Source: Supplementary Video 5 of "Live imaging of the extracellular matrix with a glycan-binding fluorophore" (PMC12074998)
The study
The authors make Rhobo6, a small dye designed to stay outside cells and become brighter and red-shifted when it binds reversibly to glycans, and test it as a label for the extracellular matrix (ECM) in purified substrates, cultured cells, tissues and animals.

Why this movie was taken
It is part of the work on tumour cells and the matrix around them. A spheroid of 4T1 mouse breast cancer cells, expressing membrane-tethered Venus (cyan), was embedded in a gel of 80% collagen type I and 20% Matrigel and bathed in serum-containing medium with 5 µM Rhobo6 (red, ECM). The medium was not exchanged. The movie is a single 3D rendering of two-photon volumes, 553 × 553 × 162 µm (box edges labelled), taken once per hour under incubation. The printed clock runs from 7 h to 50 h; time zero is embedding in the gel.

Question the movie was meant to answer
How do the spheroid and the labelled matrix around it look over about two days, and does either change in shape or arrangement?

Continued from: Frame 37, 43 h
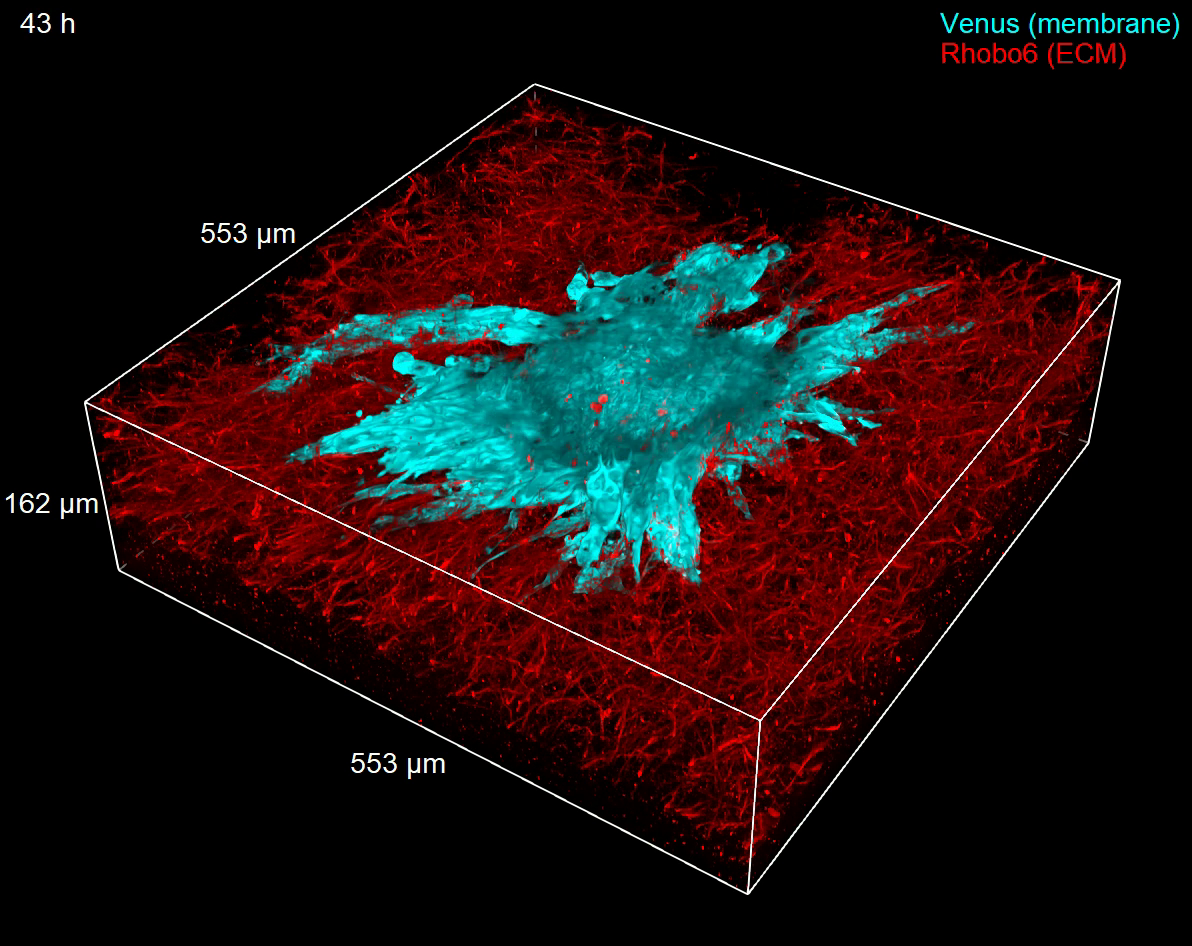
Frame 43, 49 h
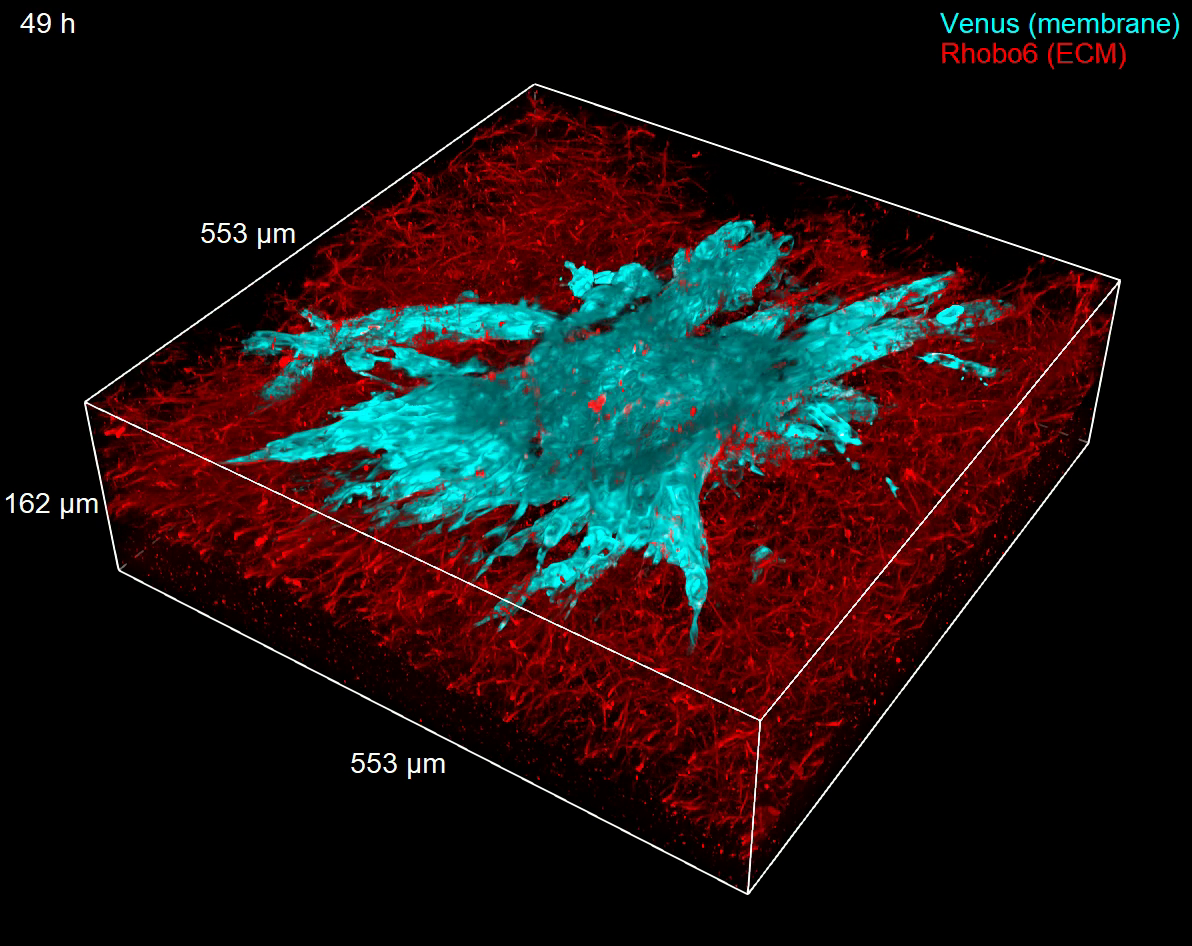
The tumour keeps invading mainly as connected strands, and at least one single cell now seems to have left. The slender cell between the near-side prongs and the opposite flank has a visible gap behind it at 44 h; it moves roughly 40 µm further by 47 h and then stays about 30 µm from the nearest tumour edge. A link through deeper gel could still be hidden, but this is the clearest departure yet.

The broad front's leading strand gains roughly 50 µm, while the larger near-side prong narrows from a blunt end to a long, thin tip, gaining a similar distance. Its nearly steady advance contrasts with the earlier extend-and-retract cycles, so its leader has probably found lasting grip. Cells beside it spread outward in slender files.

The rounded cell at the front's upper edge regains branched processes by 45 h, and its site fills with an elongated strand. That argues against death, leaving retraction or division. The long strand's loosened end forks into two tips, supporting cells spreading apart.

On the opposite flank, followers thicken the thin tips, and an elongated cell lies beyond from about 46 h without visible connection. It may have detached or risen from deeper gel. Fibres remain aligned with the broad front, but still only locally.

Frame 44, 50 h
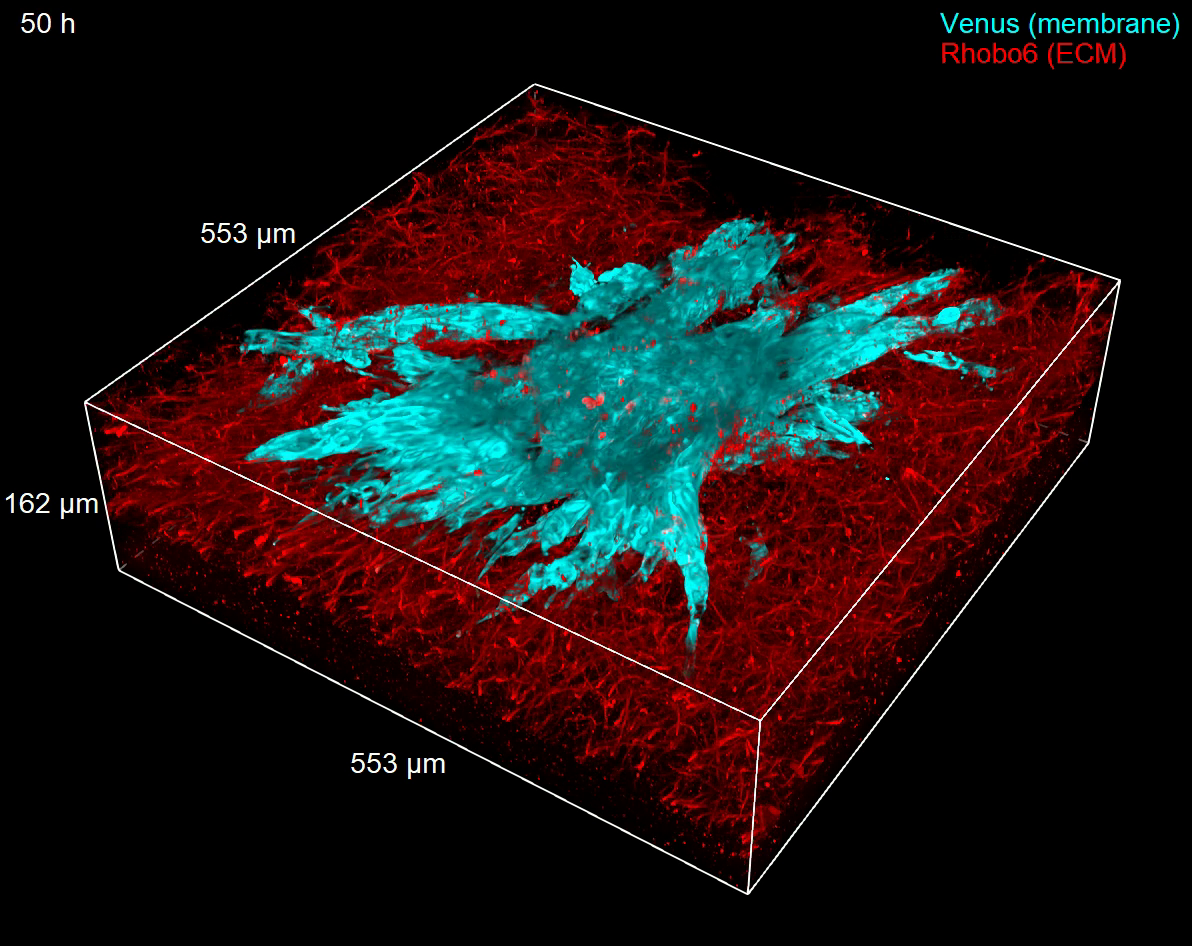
The tumour ends the movie still invading, but its leaders still do not advance steadily. The broad front's leading strand pulls back roughly 20 µm within an hour and becomes blunter, probably because its leader lost grip and recoiled. The near-side prong holds its length and adds a faint tip, consistent with the lasting grip I suggested. Above the broad front, the elongated strand parts: its end cell now lies against the long strand, while the remainder forms a broader, fanned edge. That cell may have changed neighbours, though overlap in depth could mimic contact. The supposedly detached cell on the opposite flank now reaches back toward the strand, so its escape remains unproven; the one beside the near-side prong still lies about 30 µm clear.

Across 43 hours, the compact ball has become a star of multicellular strands covering about five times its starting outline. The matrix changed less: its fibres persist, run beside the broad front's processes, and never form a clear spheroid-wide radial array. They drift together by about 1 µm per hour, converging slightly but not consistently on the tumour, so gel settling explains this as well as traction does. Rhobo6 continues to label them without medium exchange.

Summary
4T1 carcinoma cells invade by gripping matrix fibres and pulling themselves outward; in other 3D cultures this relies on integrins, actomyosin and proteases, and in collagen alone 4T1 strands need metalloproteinases but not cell division (PMC9343607). At 7 h the tumour was a compact ball about 150 µm across with a few processes. Over the next hours it extended and withdrew processes, and whole cell bodies entered the gel by 13 h. By 19 h it had sent out multicellular strands, one about 100 µm long, and by 25 h it was invading on several fronts. Up to 31 h some strands stalled or retracted while others filled, probably with followers. Outward growth then rose about 1.5-fold and held that pace, as the broad front sharpened into leader-tipped strands from 40 h. By 50 h the tumour was a star of mostly connected strands with about five times its starting outline, although one leading strand had just recoiled about 20 µm. Several apparent escapes were later overtaken or reconnected; one cell that separated at 44 h stayed about 30 µm clear, so single-cell departure is likely but rare. Rhobo6 kept reporting glycan-bearing fibres throughout.

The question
The movie answers this partly. The tumour clearly changes shape, from a ball at 7 h, through strands at 19 and 31 h, to a star at 43–50 h. The matrix remains fibrous and labelled, and no clear spheroid-wide radial array forms. Fibres run beside the broad front's processes, but all fibres share a similar direction in this oblique rendering, which the viewing angle alone could largely produce. The fibres drift together by about 1 µm per hour and converge slightly, without a consistent centre on the tumour. Their visibility also changes: the far side thins by 13 h and the same fibres return by 15–17 h, the far edge brightens to 37 h and thins again, and the lower near side loses most of its signal by about 25 h. One rendered viewpoint, without a cell-free gel, cannot show whether cells degraded or realigned the matrix, or whether the gel settled.

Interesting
First, strands may follow existing fibres: those beside the future broad front already share its later direction at 7 h. That match is no better than for fibres elsewhere in the gel, so confidence is low. Measure orientation in the original volumes before invasion, then test gels with imposed alignment and contractility inhibitors.

Second, Rhobo6-positive spots at the tumour body grow from one obvious and several small spots at 31 h to a few dozen by 49–50 h, while the visible body roughly doubles. Their increase is fairly clear, their identity is not: dying cells, trapped or secreted matrix, or internalised dye. Examine single optical sections with death, collagen and endosomal markers.

Third, matrix right behind the tumour, between its far-side strands, never regains its early fibre density, although the wider far side recovers by 17 h. Local proteolysis or cells pushing fibres aside could do this, as could shading by the tumour; confidence is low. Stain cleaved collagen, and track embedded beads with and without cells, adding myosin or protease inhibitors.

